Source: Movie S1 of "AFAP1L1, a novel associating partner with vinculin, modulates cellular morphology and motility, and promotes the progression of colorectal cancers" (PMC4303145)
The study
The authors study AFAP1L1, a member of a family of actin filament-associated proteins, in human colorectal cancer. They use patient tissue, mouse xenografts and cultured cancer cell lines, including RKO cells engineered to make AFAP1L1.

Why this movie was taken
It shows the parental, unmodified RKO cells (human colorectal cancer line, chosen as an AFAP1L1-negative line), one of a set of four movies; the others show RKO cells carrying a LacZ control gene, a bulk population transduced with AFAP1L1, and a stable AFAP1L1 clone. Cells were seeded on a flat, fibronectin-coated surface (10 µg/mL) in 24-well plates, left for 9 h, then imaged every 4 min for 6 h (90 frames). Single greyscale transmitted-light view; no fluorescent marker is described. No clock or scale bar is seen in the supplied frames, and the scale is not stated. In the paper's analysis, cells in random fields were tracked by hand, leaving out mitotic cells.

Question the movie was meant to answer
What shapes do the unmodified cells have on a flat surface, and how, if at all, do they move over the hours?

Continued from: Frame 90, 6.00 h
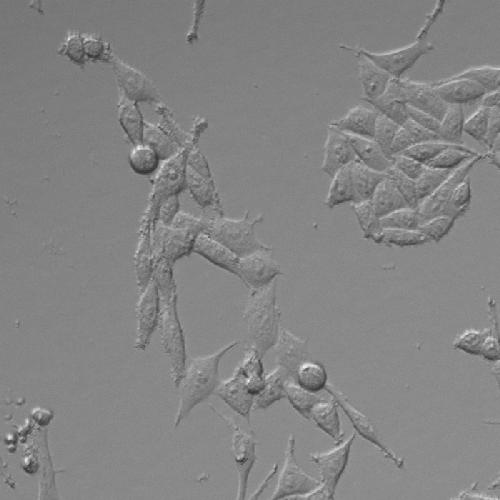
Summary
These RKO cells grip fibronectin, remodel their edges and divide without dispersing. Actin polymerisation probably drives their protrusions and actomyosin tension their retractions, but no molecules are labelled. At 0 h they form overlapping islands, a chain and lone spindles. The bridge between left island and chain snaps at about 1.28 h, reforms by 2.97 h and is still present at 6.00 h, while other contacts last only minutes. The lone spindle links to the left island by 1.55 h, then becomes star-shaped.

Division is the most frequent large shape change. Thirteen clear divisions, and two probable ones at the right edge, occur between 0.13 and 5.60 h, including four in the right island between 3.10 and 3.44 h. Each cell rounds up, splits quickly, and its daughters usually flatten within tens of minutes. By 6.00 h the right island is a crowded, flattened patch that still covers over 90% of its starting area; two more spheres in the left-hand groups have not divided. Near the left edge, a rounded cell blebs at 4.45 h, two refractile bodies lie there by 4.52 h, and they appear to fragment by 6.00 h.

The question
The movie answers the shape question clearly for this field. Interphase cells are mostly spindle-shaped or polygonal, with tapered ends and ruffled or spiky margins; spheres are mainly mitotic, although some cells compact briefly without dividing (0.00, 1.96 and 6.00 h).

It answers the movement question only partly. Islands keep their places between 0.00 and 6.00 h while cells extend, retract and exchange neighbours. Some shift bodily: a spindle meets the chain's foot by 4.18 h, and the original lone spindle ends about one of its own lengths from its start, with roughly half of that shift between 4.04 and 4.72 h. Without a scale or tracking of many cells, speed and persistence cannot be given. This movie alone cannot show what AFAP1L1 does; that needs the companion movies.

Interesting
1. Rounded phases vary, from about 20 minutes (3.03 to 3.37 h) to about 50 (2.56 to 3.44 h). In many systems the time to satisfy the spindle checkpoint sets mitotic duration (PMC7877541); slow chromosome attachment or crowding may act here. I am confident of the variation, not its cause. Labelled chromosomes, with and without a spindle-checkpoint inhibitor, would test this.

2. Sister cells can respread unequally: one flattens while the other stays round (3.37, 4.31, 4.79 h). In the pair from 3.98 h, one daughter probably stays small and compact for nearly two hours at the island's edge. Free space, neighbour contact or inherited adhesions could explain it. I am fairly sure of the asymmetry in these pairs. Tracking many pairs with a paxillin reporter, on isolated and crowded micropatterns, would separate these.

3. Groups in one field organise differently: by 6.00 h the right island is compact with smooth boundaries, while the left-hand groups stay stringy and spiky. Density, adhesion differences or clonal variation are possible. The contrast is clear, but only one field is seen. Cadherin and integrin staining, traction measurement and replated subclones would help.

